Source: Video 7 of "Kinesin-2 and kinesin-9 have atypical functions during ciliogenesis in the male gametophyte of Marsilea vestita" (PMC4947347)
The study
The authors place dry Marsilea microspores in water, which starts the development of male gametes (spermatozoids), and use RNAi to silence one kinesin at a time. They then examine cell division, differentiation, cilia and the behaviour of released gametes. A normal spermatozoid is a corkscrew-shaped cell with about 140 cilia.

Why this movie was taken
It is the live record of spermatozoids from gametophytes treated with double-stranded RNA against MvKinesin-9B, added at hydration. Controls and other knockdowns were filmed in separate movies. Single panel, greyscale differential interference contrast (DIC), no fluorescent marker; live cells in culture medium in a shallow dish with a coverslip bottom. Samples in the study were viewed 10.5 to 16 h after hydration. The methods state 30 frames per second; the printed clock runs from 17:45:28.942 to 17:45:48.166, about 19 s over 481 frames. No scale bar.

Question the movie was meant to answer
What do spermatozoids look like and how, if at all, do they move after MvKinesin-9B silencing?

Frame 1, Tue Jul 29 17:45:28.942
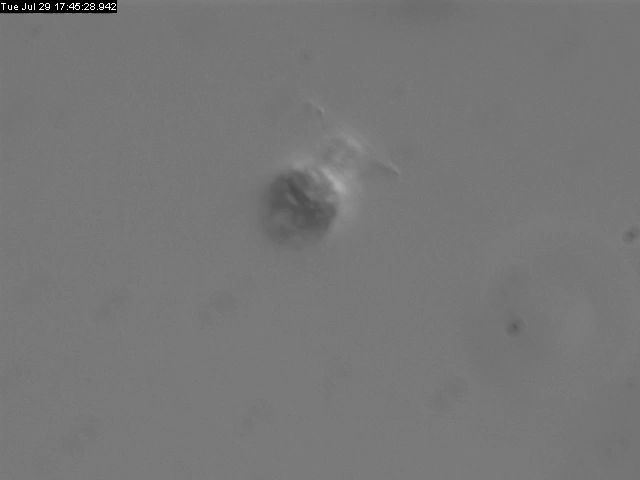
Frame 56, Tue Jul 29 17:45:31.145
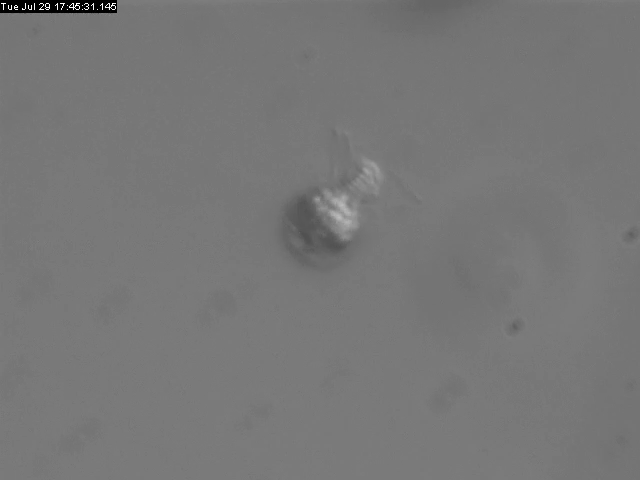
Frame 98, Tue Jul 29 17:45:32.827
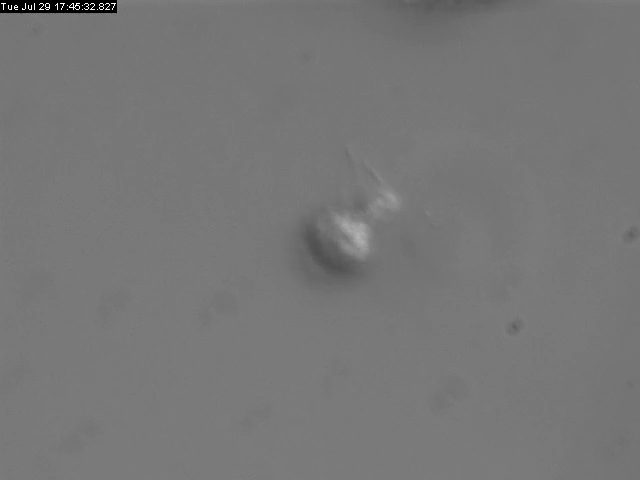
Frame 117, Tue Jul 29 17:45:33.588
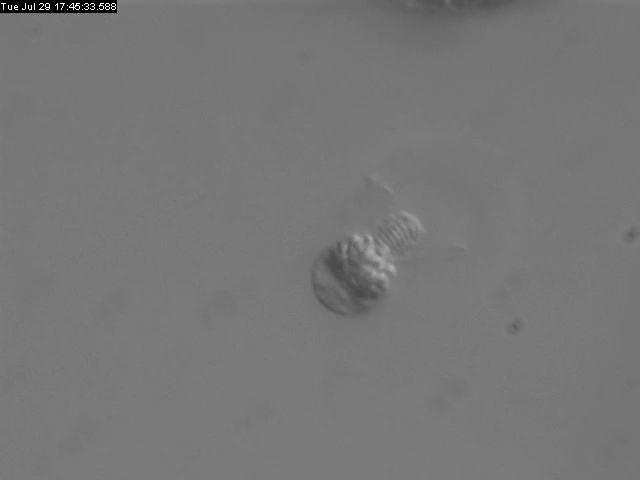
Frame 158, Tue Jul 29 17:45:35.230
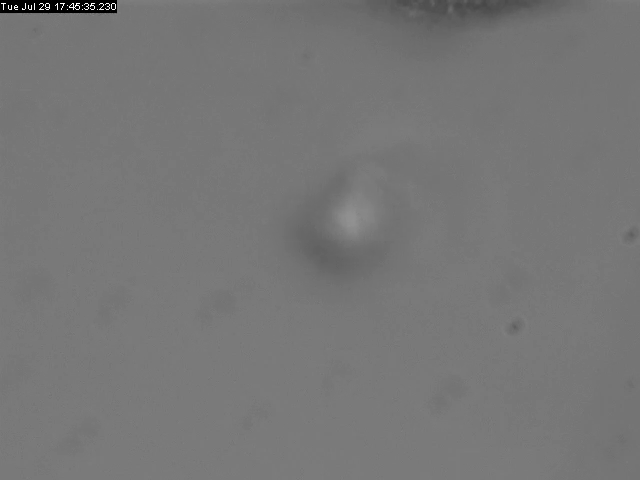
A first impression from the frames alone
The spinning gamete creeps sideways, in the same sense both times, as if rolling along a surface. Seen: in both calm stretches the vesicle moves mostly across the coil axis and toward the same flank, by about 1.2 vesicle widths in the first 4.9 s and about 1.5 widths from 40.3 to 46.4 s (my estimates from the contact sheets). The later neighbour drifts the opposite way, so one uniform flow fits poorly. Established: a body spinning about an axis parallel to a nearby wall translates sideways because drag is larger on the wall side. Inference: the sideways creep may be slow, slipping rolling on or near the coverslip, driven by ciliary torque. At about 1.4 turns per second, rolling without slip would be far faster, so only weak coupling is needed. The notes treat these shifts as sway and do not consider a persistent drift linked to spin.

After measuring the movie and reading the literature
Sideways shift is jerky, reverses, partly field drift
In one fern sperm cell the net shift in the two chosen stretches is toward the same side, but about a third of the later shift is shared with a nearby spore, the rest is jerky while the spin rate stays the same, and the cell moves back in between, so steady rolling along a surface is not supported.

The claim is that a spinning spermatozoid, filmed after MvKinesin-9B silencing, creeps steadily to one side because its spin is coupled to a nearby surface. It is one cell in one film. The decisive tests, rotation sense, height above the coverslip and still beads, could not be made; the rotation test gave mixed signs.

What is seen: I tracked the vesicle and coil axis. In 2 of 2 chosen stretches the net motion is to the right flank of the coil, at 14.9 and 15.4 px/s, close to one vesicle diameter each. In the first stretch this holds turn by turn in 4 of 5 to 5 of 5 steps, which favours the first reader.

Other measurements go against a steady creep. Much of each shift falls in bursts; frames 320-390 give only 1.9 px/s. Between the stretches the cell moves back, and the net over frames 1-232 is not different from zero. In the second stretch, relative to a large spore in the same field, 6 of 9 one-turn steps at most are positive.

The spore also shows that part of the motion is not the cell's own, if the spore reports stage or fluid motion. Specks cannot serve, as they are dirt in the optics. Along the same direction the spore moves about 5 px/s. That covers 5.0 of 6.0 px/s in frames 290-390, but only 5.1 of 15.5 over 290-437, so two thirds remain unshared. Before about frame 110 the spore cannot be measured.

The most useful test compares spin with drift. Surface texture recurs every 18 frames, about 1.4 turns per second, both in 290-390 and in 390-437; yet the sideways rate relative to the spore is 1.1 px/s in the first and 26 in the second. Spin rate alone therefore does not set the motion, although a changing gap to the wall could. Spin during the reversal was not resolved.

Neither of 2 other films tracked shows a consistent flank: 7 of 20 steps in a control, 11 of 19 in Rapunzel. Neither film gave a drift reference, so this is weak.

The paper describes rolling, helical and directional swimming, with no drift measurement in the passages read or in Figs 4-6. Perpendicular drift of rotating helices at a wall is known for artificial swimmers. Irregular swimming and sway plus shared drift is the best account, about 75%; the swimming cause is inferred. Rolling remains possible at about 10%.

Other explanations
Spin-wall rolling (about 10%). For: same flank in 2 of 2 stretches; turn steps 4-5 of 5 positive in the first; about 1.4 turns/s. Against: same spin period with 1.1 versus 26 px/s relative to the spore; 6 of 9 positive steps at best in the second stretch; reversal (spin there unverified). Variable wall gap is not excluded.
Shared flow or stage drift alone (about 8%). For: the spore moves too, toward the same flank. Against: 10.4 of 15.5 px/s is not shared; the reversal (-17.4 px/s) occurs while the spore edge continues down. The neighbour moves left and down, but it is swimming itself, so it does not test flow.
Tracking or focus artefact alone (about 5%). Against: the displacement is plain by eye.
Other (about 2%).

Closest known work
Nearest: PMC7614617 (opened in passages): a magnetically rotated helix near a surface drifts perpendicular to its long axis (0.6 um/s beside 0.8 um/s propulsion at 10 Hz). Same geometry as proposed here; differs in being artificial, driven, and at a known wall. What would be new is the same effect in a multiciliated plant gamete, which is not shown here.
PMC9586970 (opened in passages): microrollers translate by unequal mobility at the wall side, with slip; artificial.
PMC4947347 (source): same cells; rolling and helical or directional swimming described, drift not measured.
PMC8387022 and PMC4354980 (not opened; abstracts): mammalian sperm rolling about their long axis.
Searches on fern sperm swimming returned no paper on wall rolling of such cells.

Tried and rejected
Centroid and mean-shift tracks jumped with focus and were replaced. Rotation sense from texture shift: mixed signs, not used. Spin during the reversal: no clear 18-frame peak in 124-215 or 160-232, so constant spin through the reversal is not claimed. Specks as stage reference: rejected, fixed in the optics. My first draft called the shift mostly shared drift; withdrawn, since the spore explains only about one third of 290-437.

